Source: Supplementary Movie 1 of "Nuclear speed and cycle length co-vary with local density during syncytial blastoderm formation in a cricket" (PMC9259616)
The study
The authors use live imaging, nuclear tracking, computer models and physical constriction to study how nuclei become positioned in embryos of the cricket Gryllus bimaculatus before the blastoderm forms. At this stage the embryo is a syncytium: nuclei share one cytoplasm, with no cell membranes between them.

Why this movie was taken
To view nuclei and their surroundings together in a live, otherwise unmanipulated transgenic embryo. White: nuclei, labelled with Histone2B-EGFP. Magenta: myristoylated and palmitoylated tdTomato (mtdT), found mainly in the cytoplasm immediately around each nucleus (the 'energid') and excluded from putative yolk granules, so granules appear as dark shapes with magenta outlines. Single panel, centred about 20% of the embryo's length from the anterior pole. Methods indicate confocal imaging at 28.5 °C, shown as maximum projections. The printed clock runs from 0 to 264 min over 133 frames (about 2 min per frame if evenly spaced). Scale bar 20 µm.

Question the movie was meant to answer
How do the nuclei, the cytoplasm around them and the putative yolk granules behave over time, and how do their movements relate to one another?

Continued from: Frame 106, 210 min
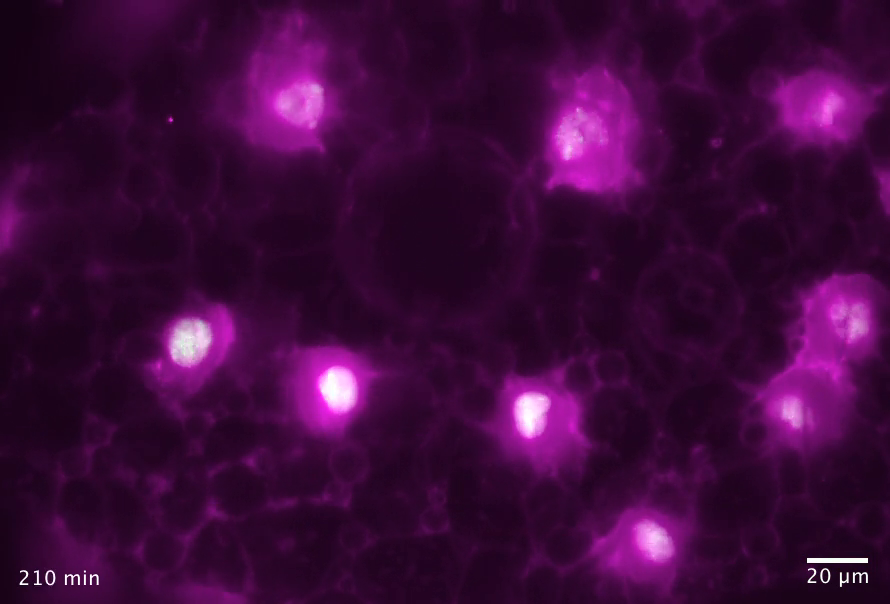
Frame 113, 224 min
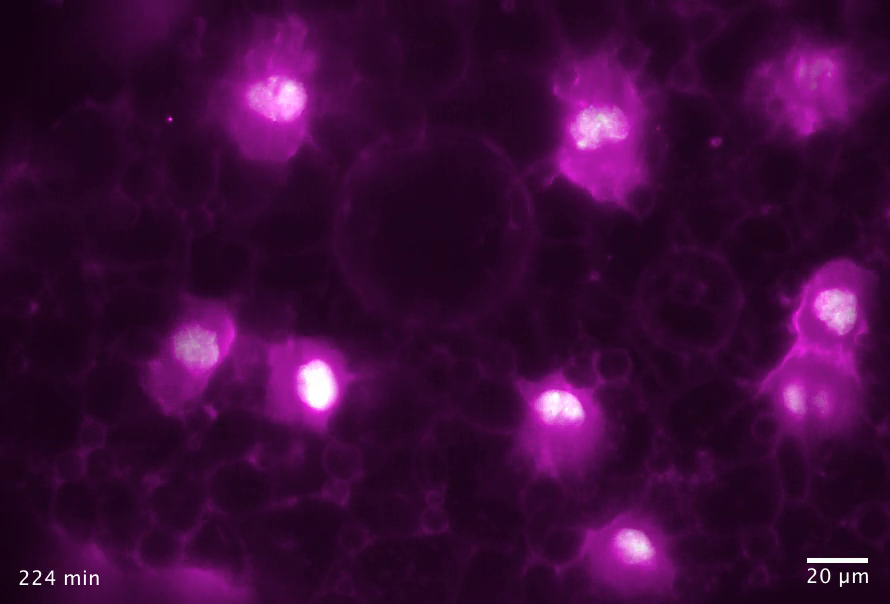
The newest daughters keep migrating as the oldest nuclei appear to begin preparing for another mitosis. The middle sisters spread from about 63 to 80 µm and the posterior-side pair from about 62 to 71, long after their mtdT links disappeared, while the large granule shifts only about 1 µm. The pair beside it speeds up too, going from about 91 to 104 µm apart. Local aster pulling still fits best: in *Drosophila* explants, repulsion of asters from a boundary fades beyond about 30 µm [PMC10911390], so sisters this far apart are unlikely to be pushing on each other, if cricket asters are of similar size.

Beside that granule, both sister nuclei turn coarsely speckled and widen, and both come to within about 2 µm of the centre of their cytoplasm. The posterior energid lengthens by about 5 µm across its widened nucleus and the anterior one hardly at all. This is probably condensation.

The contact test shows no strong repulsion: at the posterior edge, touching energids stay joined by a brighter mtdT neck, and their nuclei close from about 35 to 31 µm without their cytoplasm fully merging. The middle's anterior daughter also approaches the inner anterior nucleus, from roughly 51 to 41 µm, with faint mtdT between them. The energid that carried the crescent blurs and dims, probably sinking.

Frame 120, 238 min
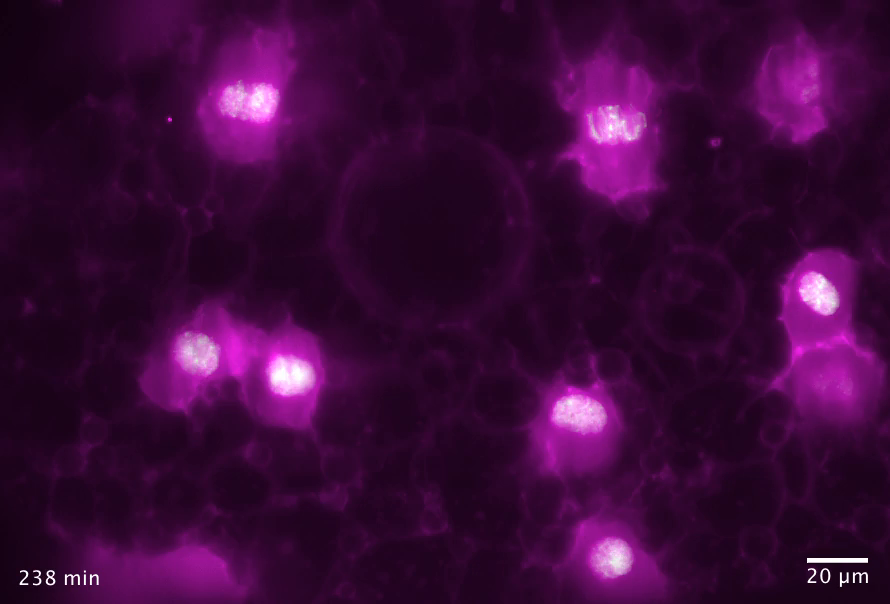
The energids beside the large granule go deeper into mitosis while their younger neighbours rebuild and keep moving. Chromatin in the posterior sister resolves into bright, nearly parallel threads across a widened band by 238 min, fitting prometaphase; the anterior sister lags, broad and finely speckled. This supports the condensation suspected at 224 min. The anterior one still moves about 9 µm and the posterior one about 6 µm away from the nearly still granule, so early condensation need not stop travel.

The middle sisters spread from about 80 to 95 µm as their nuclei enlarge. The anterior one closes on the inner anterior nucleus, from 41 to 31 µm, doing most of the moving, and mtdT brightens where their cytoplasm meets from about 232 min. At the posterior edge, the older contact sharpens into a line while the nuclei stay about 30 µm apart. Energids may therefore tolerate contact but resist closer approach, perhaps because opposing asters limit each other, although the lower nucleus is leaving focus. The crescent's energid regains sharper edges, so my suggested sinking did not continue.

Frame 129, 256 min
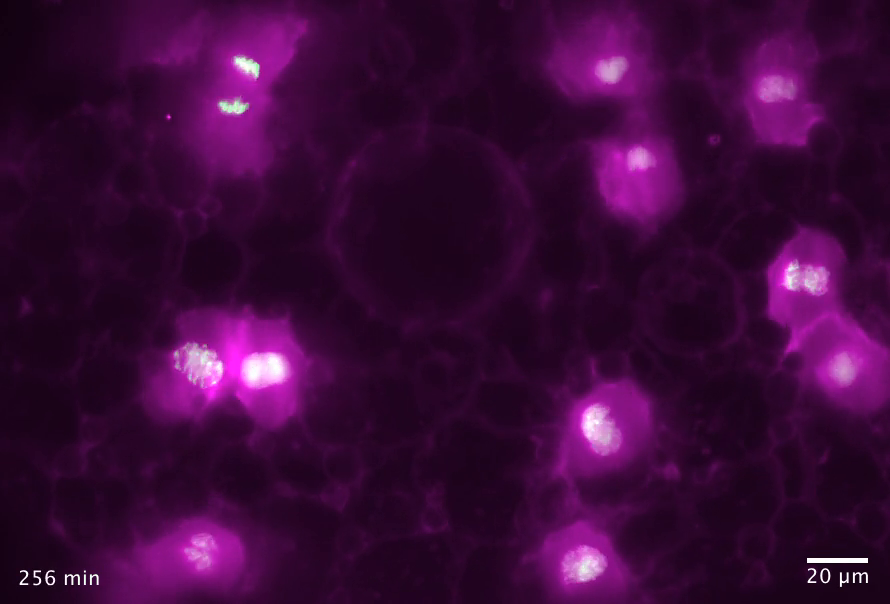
Both sister nuclei beside the large granule now divide again, about 100-110 min after their parent, but out of step. The posterior one gathers its chromosomes into a tight metaphase plate by 242 min and has split by 248; the anterior one forms its plate at about 248 and splits by 254. Even sisters therefore keep separate timing. The posterior pair separates from about 14 to 30 µm, slowing from nearly 4 to about 1.3 µm/min as chromatin dims. Both spindles lie along their lengthened energids, roughly perpendicular to the line joining the parent sisters, as expected if duplicated centrosomes move to opposite sides of each nucleus.

The middle sisters spread from about 95 to 111 µm, and the anterior one closes on the inner anterior nucleus from 31 to 20 µm; my suggested 30 µm limit was wrong. The gap in mtdT between those two disappears by 248 min, leaving one bright patch, so their coats have overlapped or merged, yet only the inner nucleus forms threads: contact does not synchronise them. The posterior-edge contact holds near 30 µm with a visible line. Another energid's nucleus surfaces on the anterior side from about 252 min and is already clumped by 256.

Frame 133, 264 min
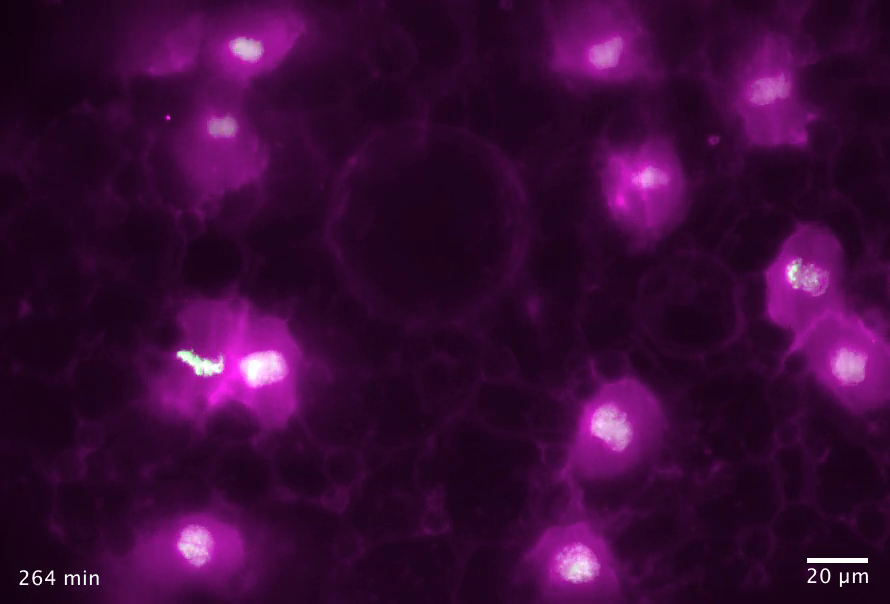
Mitosis now spreads unevenly through the energids. In the contacting pair, the inner anterior nucleus gathers its threads by 260 min into a narrow metaphase plate by 264, while its neighbour about 20 µm away keeps a broad, smooth nucleus. Contact therefore neither synchronises them nor brings their nuclei together, although their cytoplasm can no longer be told apart in projection. The plate points toward that neighbour, so its unseen spindle probably runs across the line joining the two nuclei.

Beside the nearly still large granule, the anterior pair separates from about 14 to 27 µm as its chromatin compacts, then dims. The posterior pair widens from 30 to 43 µm at a fairly steady 1.5 µm/min, little changed from the rate reached at 256. Its inner nucleus advances about 7 µm, farther than its cytoplasm's leading edge, so recentring probably begins during separation.

Several posterior nuclei become rounder and more speckled, perhaps condensing next. Throughout, energids move and divide independently of the yolk, best explained by local, probably aster-based pulling.

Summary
In this syncytial embryo, each nucleus travels and divides inside its own island of cytoplasm, moving through a nearly static yolk. At 0 min the region held packed granules and no visible nucleus. Energids rose into view or entered from the sides: the first nucleus appeared at 46 min, there were four by 100, and about twelve by 264, the increase coming from both arrival and division.

The posterior-side nucleus probably divided first, at about 76 min, with one sister lost to depth; the middle one may have divided unseen at the same time. Three of the four energids then slowed as chromosomes condensed and aligned (about 100-142 min). Four clear divisions followed, with anaphase beginning between about 144 and 182 min. Each energid lengthened along its spindle axis and its cytoplasm split into two lobes. Sisters kept separating after their mtdT link faded; the middle pair went from 8 µm apart at 182 min to 111 at 256. Chromatin decondensed and older nuclei recentred. The sisters beside the large granule divided again by 248 and 254 min, about 100-110 min after their parent, close to the roughly 100 min between the two divisions of the posterior-side nucleus. Pulling by microtubule asters on nearby cytoplasm probably drives this travel, but microtubules were not labelled.

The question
The movie answers the descriptive question clearly, but the mechanism only partly. Nucleus and cytoplasm travel as a unit, though not rigidly: cytoplasm often leads after anaphase (168 min) and nuclei later recentre (210-234). Granules mostly creep, about 4 µm together in the first 34 min and typically 1-2 µm per interval afterwards, and do not share energid paths. Between 42 and 60 min one energid moved about 20 µm while surrounding granules moved 1-2. From 146 to 168 min sisters separated to 64 µm past a nearly still large granule, and 182-256 min shows prolonged spreading. This argues against bulk flow moving energids here, unlike *Drosophila*, where cortical contraction drives flows that spread nuclei [PMC10645513], and favours local forces. Deeper flow, vertical motion and the force-generating structures remain unseen.

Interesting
1. Touching energids keep separate nuclei. One pair met near 232 min and its nuclei closed to about 20 µm. By 248 the mtdT gap between them had gone, so their cytoplasm overlaps or has merged, whereas the posterior-edge pair kept a visible line and stayed about 30 µm apart. Opposing asters might keep nuclei apart; in *Drosophila* explants asters effectively push over short distances [PMC10911390]. The spacing is clear in projection, the cause speculative. Image microtubules and membranes in 3D, then depolymerise microtubules locally.

2. Timing is local. Sisters beside the large granule divided 6-8 min apart, and contacting neighbours at 264 min are in different phases. Nuclei may keep their own cycle clocks, or local cytoplasm may set the pace. I am confident of the asynchrony, not its cause. Test with a Cdk1 activity sensor and by measuring cycle length against cytoplasm per nucleus.

3. Cytoplasm leads separating nuclei, then nuclei recentre. Beside the large granule, nuclei lay about 5-8 µm behind the centre of their cytoplasm until about 200 min and within 2 µm by 228, just before the next mitosis. Asters may pull ahead and later centre the nucleus. The pattern is fairly clear in several sisters, but not universal: one nucleus led at 100 min. Track centrosomes and ablate one aster or the midzone.

